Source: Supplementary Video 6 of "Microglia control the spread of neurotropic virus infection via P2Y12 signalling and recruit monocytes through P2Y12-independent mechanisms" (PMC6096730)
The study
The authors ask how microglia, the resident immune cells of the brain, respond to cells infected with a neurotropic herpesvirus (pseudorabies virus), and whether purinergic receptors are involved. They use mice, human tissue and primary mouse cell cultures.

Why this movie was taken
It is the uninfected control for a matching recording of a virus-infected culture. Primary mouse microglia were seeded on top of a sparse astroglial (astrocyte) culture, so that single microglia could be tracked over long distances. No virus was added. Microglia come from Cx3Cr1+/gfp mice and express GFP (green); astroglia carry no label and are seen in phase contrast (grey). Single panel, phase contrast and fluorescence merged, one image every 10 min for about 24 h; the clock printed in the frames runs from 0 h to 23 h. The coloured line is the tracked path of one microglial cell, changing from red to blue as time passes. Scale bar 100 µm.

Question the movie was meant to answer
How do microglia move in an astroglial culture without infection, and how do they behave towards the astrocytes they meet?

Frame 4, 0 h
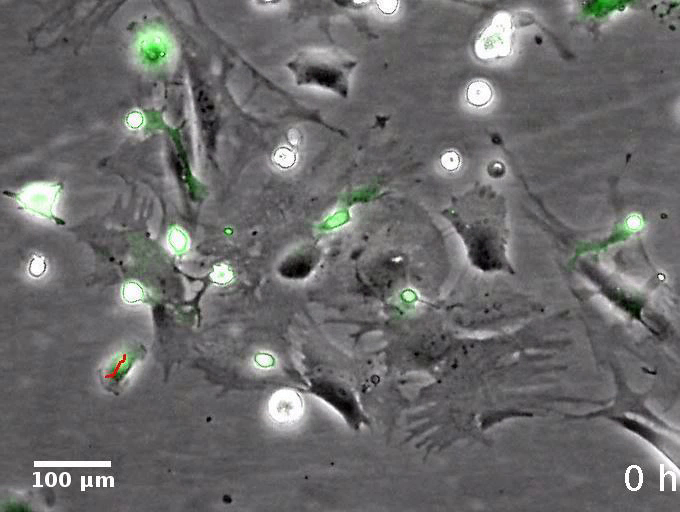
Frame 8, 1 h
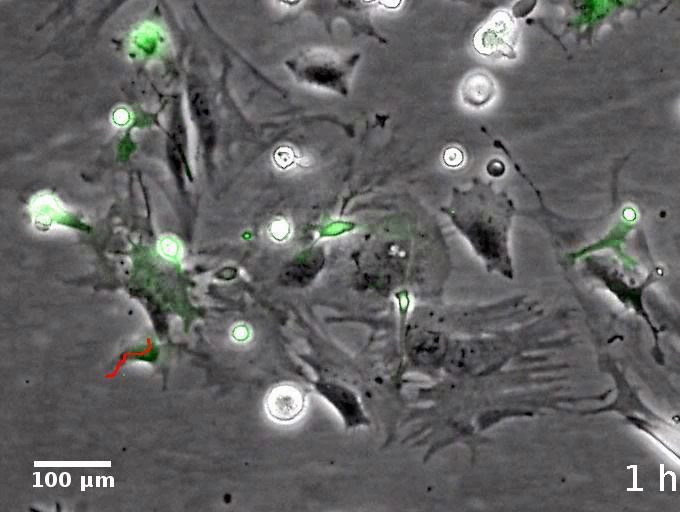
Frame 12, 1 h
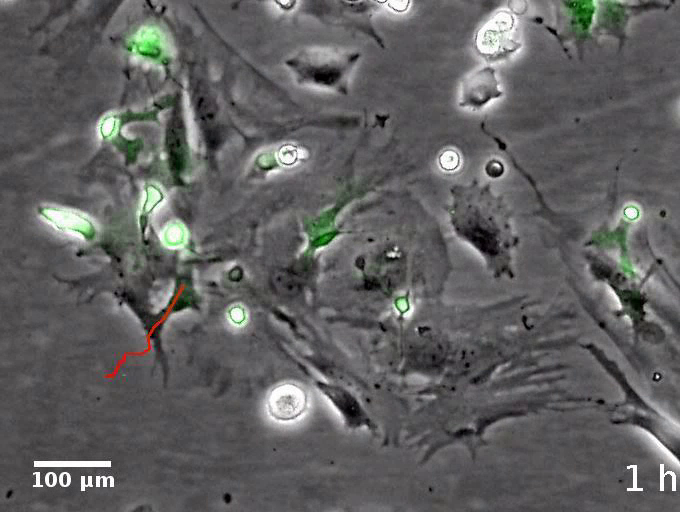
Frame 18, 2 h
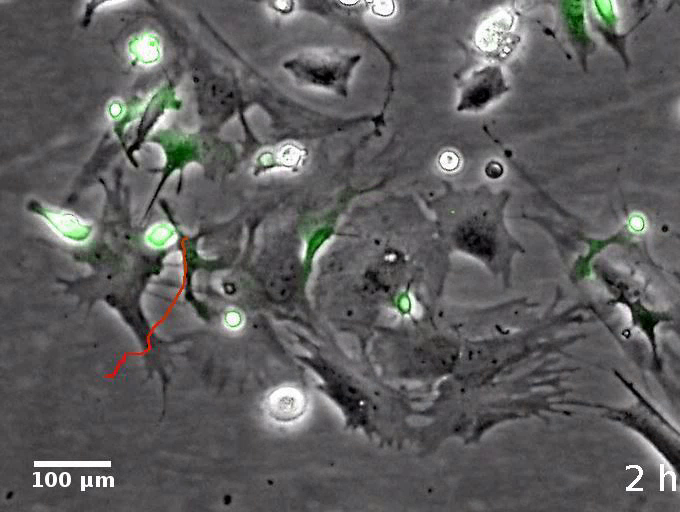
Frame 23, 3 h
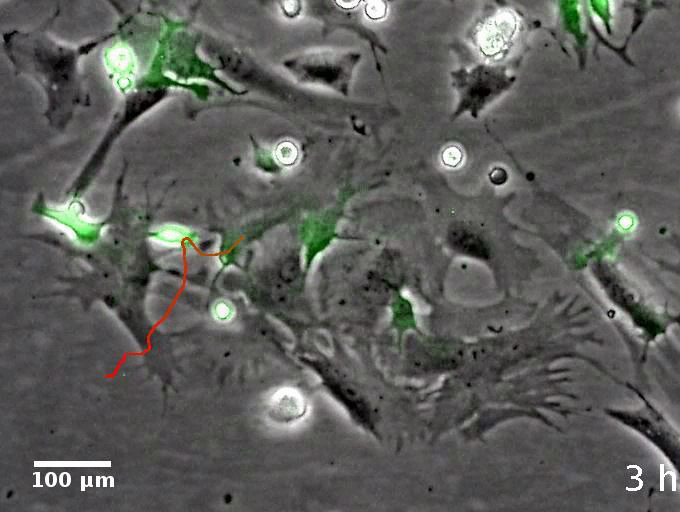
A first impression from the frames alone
The late engulfment candidate can apparently be traced back to the first hour and is conveyed slowly before uptake, while its bright neighbour stays behind. The dark-ringed body that nears the lower-right microglion at about 20 h seems to be the one lying beside a bright sphere by frame 4. It barely moves at first. From about frame 57 to 115 it creeps downward, by roughly 150 µm in total before the final approach, while the bright sphere beside it stays nearly in place. The steps between sampled frames are small, so continuity is plausible. Two bodies starting side by side therefore have different fates. Astroglial surface or sheet flow could carry one and not the other, or the bodies may differ in adhesion or in surface signals. Long conveyance before microglial contact would give astroglia a part in delivering debris, which is inference.

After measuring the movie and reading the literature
One debris body drifts inward, then meets microglia
In an uninfected culture, one small dead-looking body can be followed for 20 hours as it travels to beside an astrocyte's nucleus and is then apparently swallowed by a microglial cell, while its bright neighbour stays behind; what moved it was not tested.

First, what did not come out. The test that the body is carried by the astrocyte needs the astrocyte's texture to move with it. My first measurement seemed to show this (r = 0.68), but the same measurement around the neighbouring sphere gave 0.69: it was reading the objects' own halos. Away from the halo the correlation is 0.23 (p = 0.10); toward the nucleus it is 0.34 (p = 0.02, uncorrected), against -0.05 at another astrocyte and -0.16 on empty dish. Carriage is therefore an inference.

What is seen is one body. A small dark-ringed object beside a bright sphere is the same in every frame from 4 to 123, with forward and reverse tracks within 5 px. It is still for the first 14 tracked frames, starts sharply at frames 19-20, moves 52 µm inward by frame 38, 28 µm back by frame 54, and 134 µm downward over frames 57-115. The first reader had the late creep right, but missed the early run and the reversal. The sphere moves 10 µm net, with no correlation in velocity, and drift is negligible.

The body closes on the astrocyte's dark perinuclear zone from about 75 to 20 px and then stays beside it. By eye, the lamella is at its edge when it starts. Microglial green is almost absent during the main run. Binding to the astrocyte and inward surface transport fit best, at about 60%; displacement by the whole astrocyte or movement of its own remain possible. It moves over the visible texture rather than with it.

At frames 124-125 a microglial extension arrives. Green around the body rises to 5-11 units in the 11 frames measured, and it is deformed and pulled in. Death, position on or inside the astrocyte and completed uptake are untested. Microglia passed close by in frames 35-38 without taking it, and one event cannot show that delivery helps.

The source paper does not mention it, and Fig. 3b crops it out. The nearest paper, PMC3312890, already shows astrocyte processes dragging dead cells to the cell body; PMC8173980 shows microglia clearing perinuclear deposits from astrocytes. Left as new is only the joined sequence on one cell-sized body. There was no second case in four other movies, one of them closely comparable. Distances depend on a scale bar that disagrees about 2.7-fold with the figure legend.

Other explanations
1. Passive drag or displacement by crawling or contraction of the whole astrocyte, without specific binding: about 20%. For: the dark zone moves the same way. Against: the body closes on it.
2. A self-moving unlabelled cell: about 10%. For: moves over the texture and reverses once. Against: smooth ring without protrusions.
3. Microglial pulling throughout: about 5%. Frame 36 shows green just below it and the reversal follows soon after; against, almost no green in the main run.
4. Flow, drift or loose rolling: about 5%. Drift is negligible and the neighbour uncorrelated, but a loosely attached body could still roll.
5. Identity swap: below 2%.
Why the neighbour stays: height, adhesion to the dish, lamella reach or surface signals; n = 1 pair, so the movie cannot choose.

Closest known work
Nearest: PMC3312890 (opened): in mouse cultures astrocyte processes adhere to dead cells and drag them toward the cell body (Fig. 3A, Video S1), with long storage. Same: inward travel and arrival near the cell body. Differs: scratch injury, and in the passages read no later removal by microglia.
PMC8173980 (opened): microglia attached to an astrocyte attract and clear its perinuclear alpha-synuclein deposits. Differs: protein aggregates inside the astrocyte, not a cell-sized body.
PMC5299216 (opened): a bead on a fibroblast lamellipodium moves rearward at about 47 nm/s, roughly 170 µm/h and tenfold faster than here.
PMC10276914 (opened): astrocytes store dead neurons; transfer to other astrocytes.
PMC9592609 (abstract only): astrocytes clear microglial debris. Damisah 2020 was not available.
Left as new: only the joined sequence on one cell-sized body, seen once.

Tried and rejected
Withdrawn: texture coupling as evidence of carriage. It was halo-contaminated; the sphere control gave the same value and the halo-free version is weak. The earlier added-shift control shows that the method reads shifts, not that it is specific. Identity swap and drift rejected. The reader's refutation test, both bodies moving with one sheet, was not met: velocity correlation near zero. Against the reading too: green above background at frames 36, 88 and 123, close microglial passage without uptake, and no second case, though the detector lost this body before frame 49. Contact timing is by eye; the kymograph dates the onset but not the contact. Sphere template tracking drifted and was replaced by a blob centroid. Ring radius after frame 125 jumped between 2.7 and 9.3 µm, so shrinkage is by eye. One texture script failed.

